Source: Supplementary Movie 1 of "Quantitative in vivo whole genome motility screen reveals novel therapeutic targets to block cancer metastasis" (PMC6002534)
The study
The authors inject human cancer cells into the veins of shell-less (ex ovo) chicken embryos. Single cells lodge in the chorioallantoic membrane, a thin vascular membrane, leave the vessels and grow into colonies that can be imaged live. They use this system with an shRNA library to study which genes matter for cancer cell motility in living tissue.

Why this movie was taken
It compares control cells with cells carrying an shRNA against one of three candidate genes. All are human HEp3 epidermoid carcinoma cells, filmed in metastatic colonies in the living embryo. Green is GFP in the transduced cancer cells; host tissue is not labelled. Four panels: Scramble (control shRNA), top left; Kif3bsh1 (against KIF3B), top right; SRPK1sh1 (against SRPK1), bottom left; Nr2f1sh1 (against NR2F1), bottom right. One frame every 15 min, clock in hours:minutes at top left, from 00:00 to 07:45. Scale bar 100 µm.

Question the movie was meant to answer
How do the cells in a colony behave over several hours, in shape, arrangement and movement, and does this differ between control and each knockdown?

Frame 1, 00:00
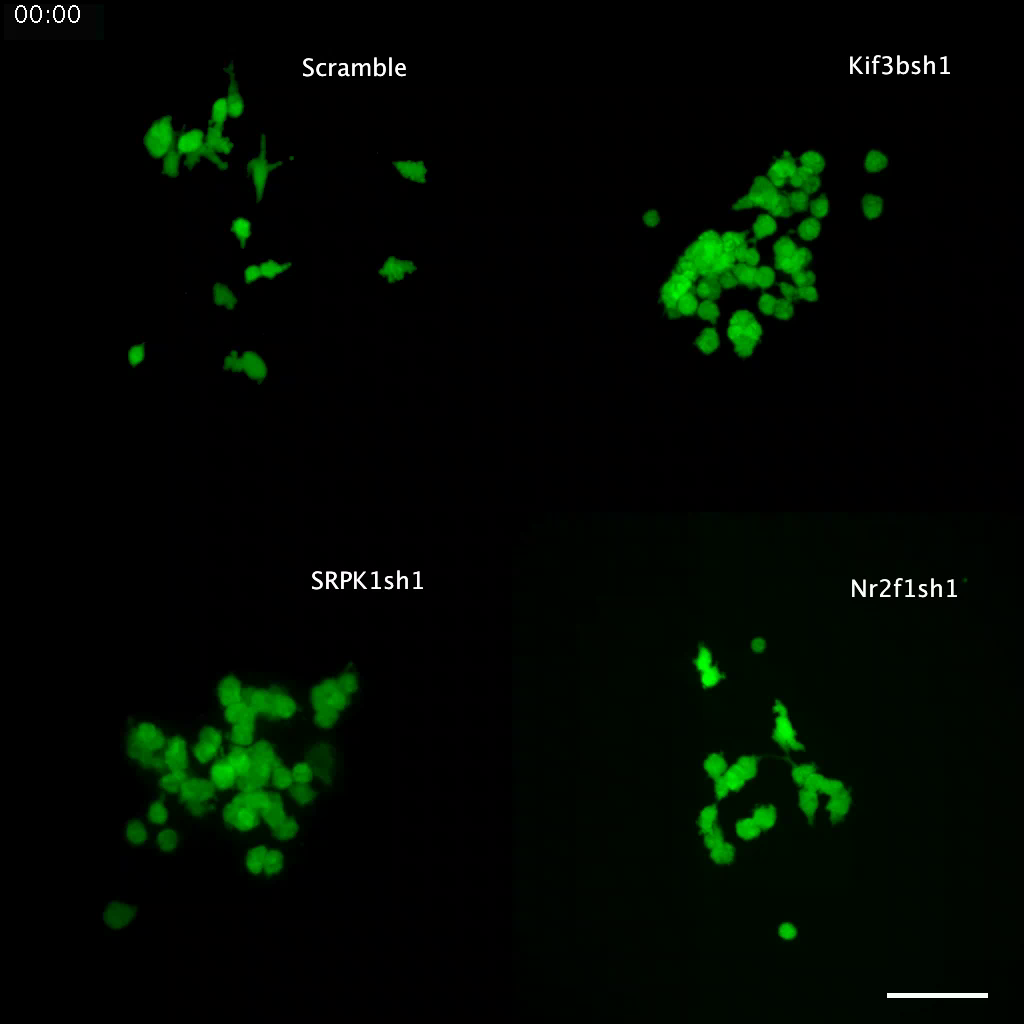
HEp3 carcinoma cells that left the chorioallantoic vessels have founded small colonies in the stroma, among collagen, fibroblasts and capillaries that carry no label here. To leave a colony, a cancer cell generally has to polarise: actin pushes protrusions forward, adhesions grip matrix or vessel wall, myosin pulls the rear along, and contacts with sister cells must yield. The three knockdowns probe this machinery from a distance. KIF3B is a kinesin-2 motor subunit that hauls cargo along microtubules, SRPK1 phosphorylates SR splicing factors, and NR2F1 is a nuclear receptor controlling transcription.

GFP fills the cancer cells, so it reports their outlines. Control cells are already dispersed: most lie apart from their neighbours, and several are spindle-shaped or branched, with pointed processes suggesting active protrusion. KIF3B-knockdown cells are mostly round and packed together, with few processes, as if daughters stayed where they were born. SRPK1-knockdown cells form a similar lobed cluster of rounded cells. NR2F1-knockdown cells are intermediate, in short chains and small groups, with a few elongated cells and one thin process reaching between groups.

These shapes suggest that the knockdowns impair polarisation or separation, but one still frame cannot show movement, and colony age or starting cell number could also differ.

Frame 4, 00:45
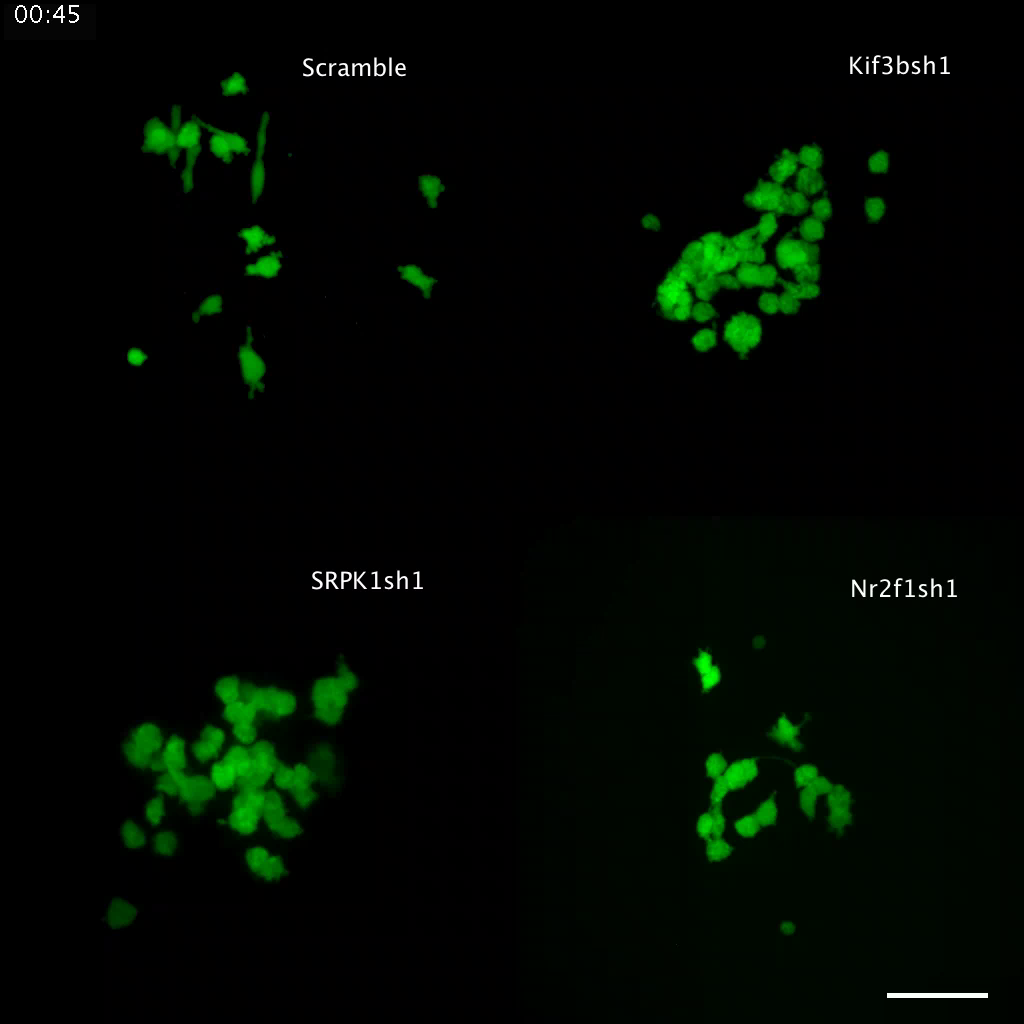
The control cells are actively remodelling and migrating, which supports the earlier reading of their processes as live protrusions. A branched cell withdraws its side arm within 15 minutes and becomes a straight spindle, as if one axis won the competition between protrusions. Another cell loses a broad side lobe, rounds up, then extends thin processes from both ends. Two isolated cells each shift about 25 µm, roughly 0.6 µm/min, while a round neighbour stays put, so tissue drift alone cannot explain it. Actin-driven extension with myosin-driven retraction, perhaps guided by collagen or vessels, would fit.

KIF3B- and SRPK1-knockdown cells largely keep their places and neighbours. They are not inert: their edges change, one pointed KIF3B-knockdown cell pulls in its tip, and a lobed cluster becomes more compact. This suggests that contractility persists but protrusion rarely becomes net travel. NR2F1-knockdown groups also hold position, although one elongated cell shortens into a star shape, showing protrusive turnover with little displacement. Crowding could still contribute in the denser colonies.

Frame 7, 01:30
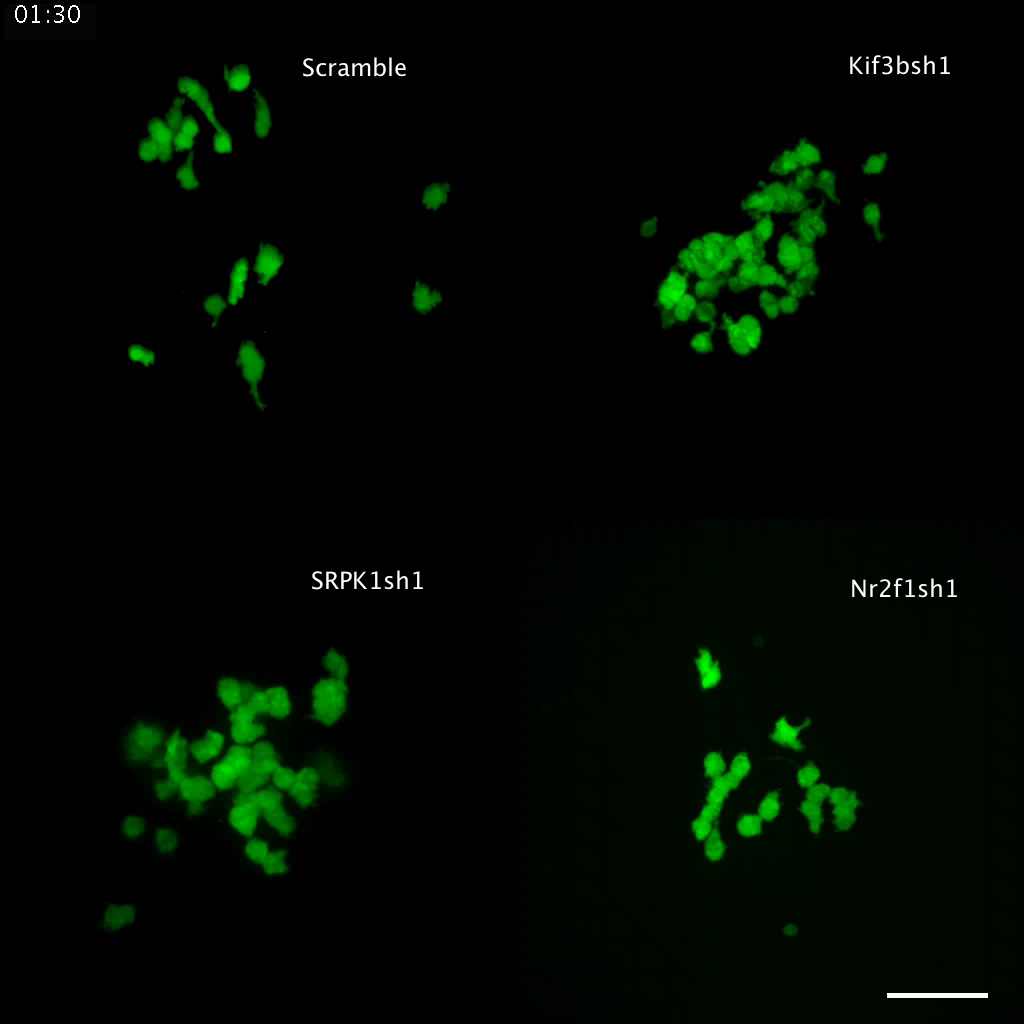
Control cells now complete the step that turns protrusion into travel. A long spindle shifts its thick body forward along its own leading process, leaves a thin tail, then draws that tail in as a shorter cell about 40 µm further on. The body relocates only after the process is established, as expected if adhesions ahead hold while myosin releases and pulls the rear. One of two adjacent control cells elongates and slips past its sister, covering about 45 µm (1 µm/min), so their contact yields easily. Not every polarised cell travels: a large bipolar one loses one process, forks the other, then keeps a single long tip while its body stays put. The formerly round neighbour elongates too.

KIF3B-knockdown cells, including an isolated one, grow pointed tails without their bodies following, so crowding alone is a weaker explanation; perhaps front-rear coordination fails. Their colony is also growing: a sphere at the colony edge becomes two smaller cells by 01:15, and a second splits into two by 01:30, very probably by mitosis, since animal cells generally round up before dividing (PMC7423972). Some roundness is therefore cell cycle rather than lost polarity, and the daughters stay side by side. SRPK1-knockdown cells mainly change outline, while NR2F1-knockdown cells draw into a tighter chain.

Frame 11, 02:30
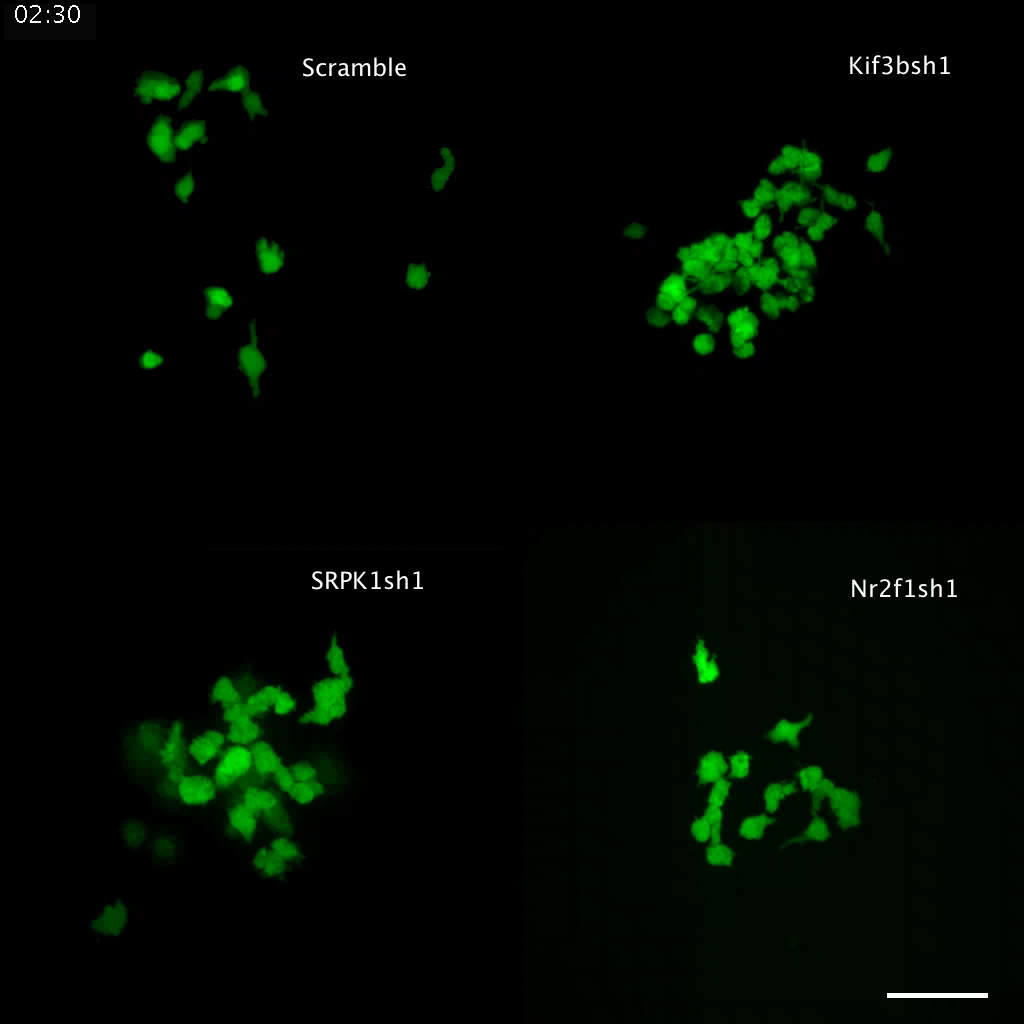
Control cells keep testing directions, and only some commitments produce travel. The large bipolar cell first lengthens the tail it had kept, then shortens it while growing a process from the opposite end. Its body hardly moves, so this is a switch of polarity axis without translocation. An isolated round cell shows the productive version: it sends out one process by about 02:00, then pours most of its body into it within 30 minutes, its centre having moved about 25 µm since 01:30. Actomyosin contraction at the rear probably drives that transfer. The control cluster loosens into pairs and single cells, while two other cells come to overlap, so contacts form as well as yield.

Knockdown cells do protrude, which argues against a simple loss of actin extension. One KIF3B-knockdown cell even leaves its colony's edge: it extends a process about 25 µm toward an isolated cell, then by 02:30 draws its body into it, trailing a thin strand, so coupling of protrusion to travel is rare there rather than absent. Another KIF3B-knockdown sphere becomes two small cells at 02:15, probably a further division. At the SRPK1-knockdown margin, a cell pair stretches out pointed tips but stays joined. One NR2F1-knockdown cell grows a long process, and another separates from its chain, so the earlier tightening was transient. An isolated round NR2F1-knockdown cell fades from view in place, by sinking out of focus or by dying.

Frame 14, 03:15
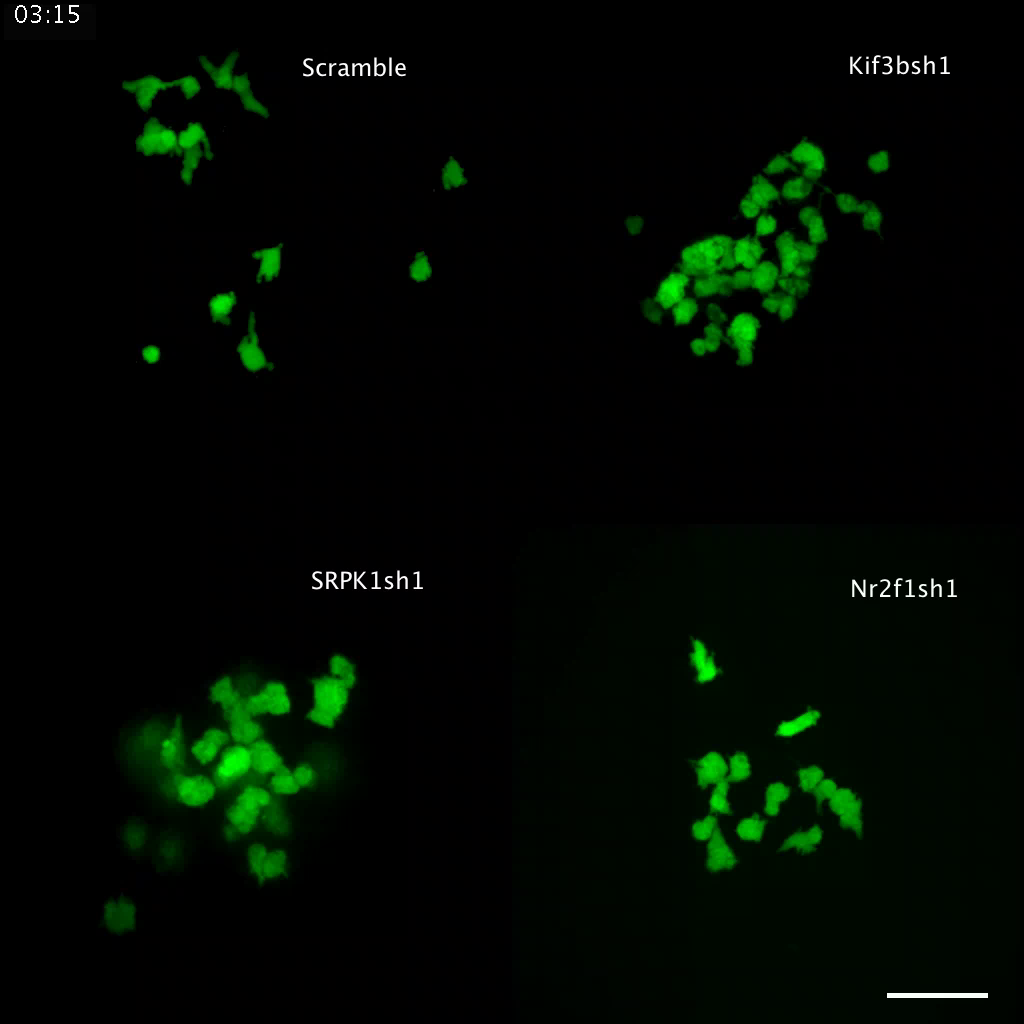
The control colony now shows contact being made as well as lost. An isolated cell moves about 25 µm to join a pair of sisters, while nearby cells branch, one reaching toward its neighbour with a thin process. Polarity is still easily lost: the curved isolated control cell becomes spiky, then compact, and the large bipolar cell holds both processes until 03:00, then largely withdraws one with little net travel. Competing protrusions, each drawing on the same actin and adhesion machinery, would explain such stalls.

In the NR2F1 knockdown, one cell shifts its body roughly 15 µm into its long process and lets go of its chain, so protrusion-to-travel coupling is not abolished. The star-shaped cell straightens into a rod. The SRPK1-knockdown pair withdraws its tips but stays joined, so that extension was exploratory. The KIF3B-knockdown cell that left its colony settles about 30 µm from where it started and meets the isolated cell by 03:00, but a thin strand still ties it to the colony: it has moved without fully releasing its rear. Its new partner meanwhile shortens its own tail. A round KIF3B-knockdown cell gives way to two smaller ones by 03:15, possibly another division, although a neighbour pressed against it could look similar.

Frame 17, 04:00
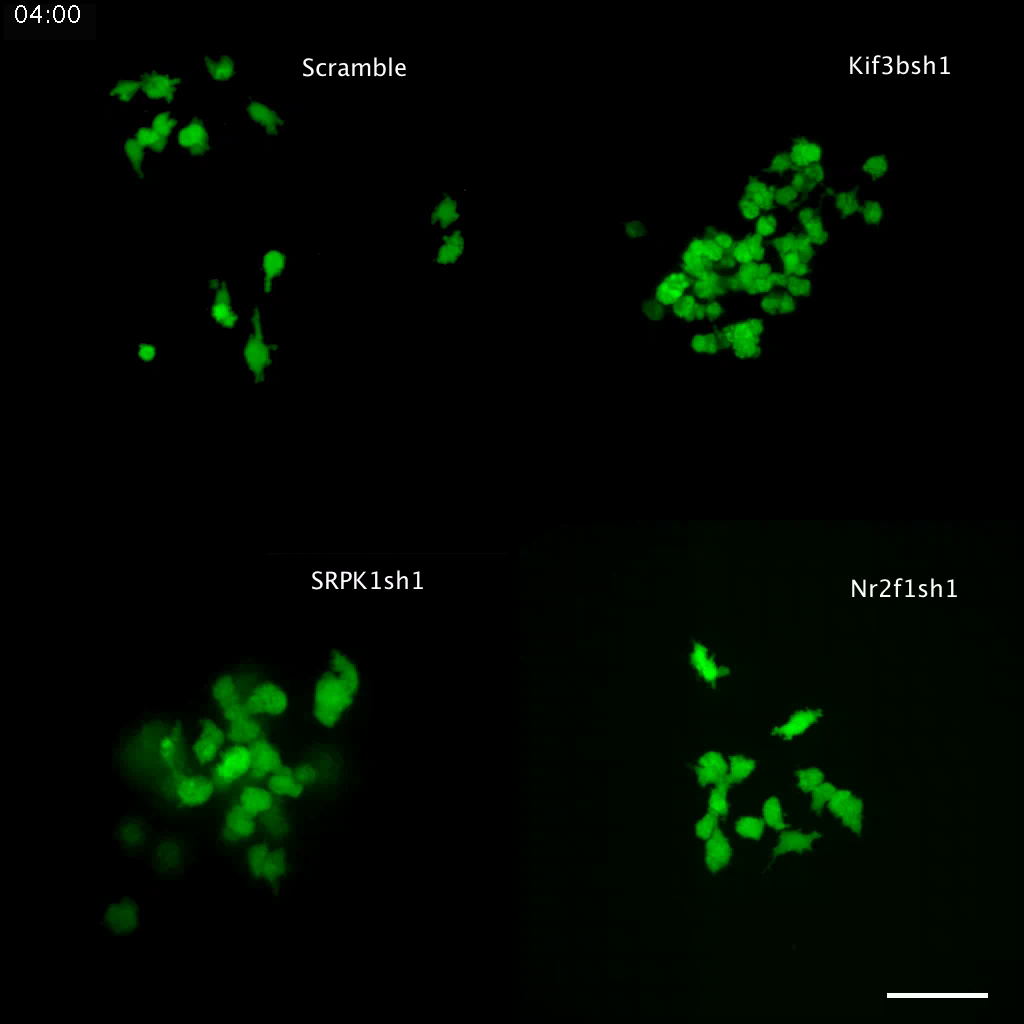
Two isolated control cells travel toward each other, narrowing the distance between their centres from about 100 to 35 µm in 45 minutes, each moving at 0.8–0.9 µm/min. The lower one first forks, then stretches sideways at 03:45, and by 04:00 has lost one arm and gathered its body on the other side, so here protrusion competition resolves into travel. A shared collagen or vessel track, or attraction between the cells, could explain the convergence; so could chance. In the upper control group, a spindle detaches from its branched sister and moves about 20 µm away. The large bipolar cell again regrows its second process without travelling.

NR2F1-knockdown cells protrude actively: the rod grows pointed ends and another cell sends out a thin process. One cell shifts about 15 µm, but the layout persists. In the SRPK1 knockdown, the marginal pair stays joined, its two lobes still distinct, and one lobe grows a thin tail without leaving. KIF3B-knockdown edge cells reshape, the cell that had left becoming star-shaped and its isolated partner withdrawing its tail. They stay linked to each other and to the colony, with almost no further movement.

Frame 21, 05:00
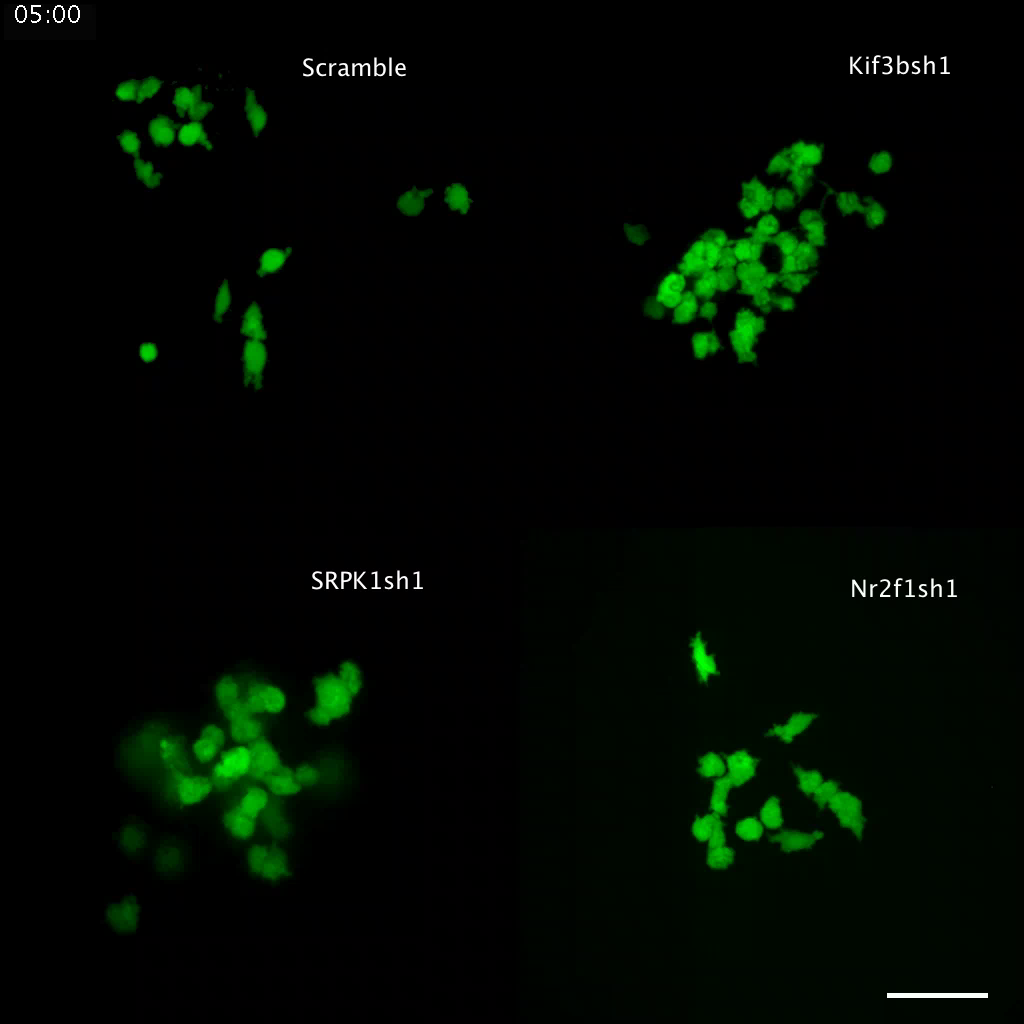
Control cells now show two outcomes of meeting. The converging pair touches at about 04:15. The upper cell extends an arm away from its partner and follows it, and by 04:45 their centres are about 50 µm apart. This resembles contact inhibition of locomotion, in which contact suppresses protrusion locally and repolarises the cells (PMC4761371), though one encounter cannot prove it. In contrast, a bright cell leaves its overlapping partner and travels about 30 µm to abut the large bipolar cell. That cell withdraws the process facing the newcomer and forks its opposite tail, yet its body stays put. The small round cell briefly puts out short processes, then retracts them.

KIF3B-knockdown cells part around a round gap roughly 20 µm wide, perhaps around an unlabelled host structure, but the colony stays together. The SRPK1-knockdown pair withdraws its tail and remains two joined lobes, so that protrusion did not lead to travel. An NR2F1-knockdown cell retracts its thin process while another group grows a pointed tip, with the layout preserved.

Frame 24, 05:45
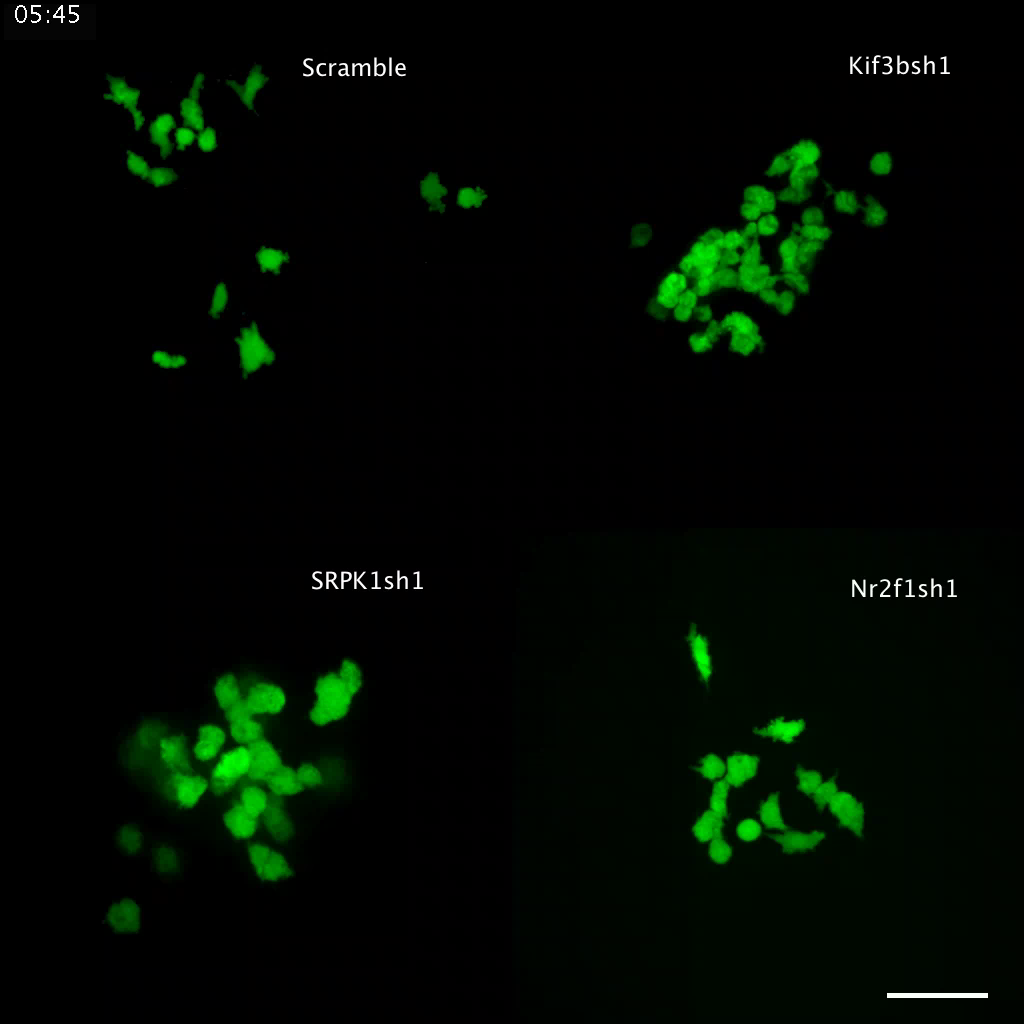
Control cells again turn protrusion into travel, and the small round cell now succeeds. By 05:15 it has grown one process, by 05:30 its body is narrowing into it, and by 05:45 it is a lobed cell about 20 µm further on, so its earlier retractions did not mean it could not move. The dimmer of the separated pair likewise pours its body into the process facing its partner, comes within about 2–5 µm of it at 05:15–05:30, then the two part slightly. A cell that turns straight back toward its partner fits simple contact inhibition poorly, although no second contact is resolved. The large bipolar cell and its bright neighbour draw into one broad, spiky outline, more likely overlap than fusion. In the upper group a tailed cell gives way to two smaller round ones, by division or by a hidden neighbour sliding out.

KIF3B-knockdown cells close the round gap into a cleft, so a fixed host structure there is less likely; their colony still holds together. SRPK1-knockdown cells smooth their edges in place. NR2F1-knockdown cells keep reshaping without leaving their groups, and one becomes a smooth sphere by 05:45, perhaps on entering mitosis.

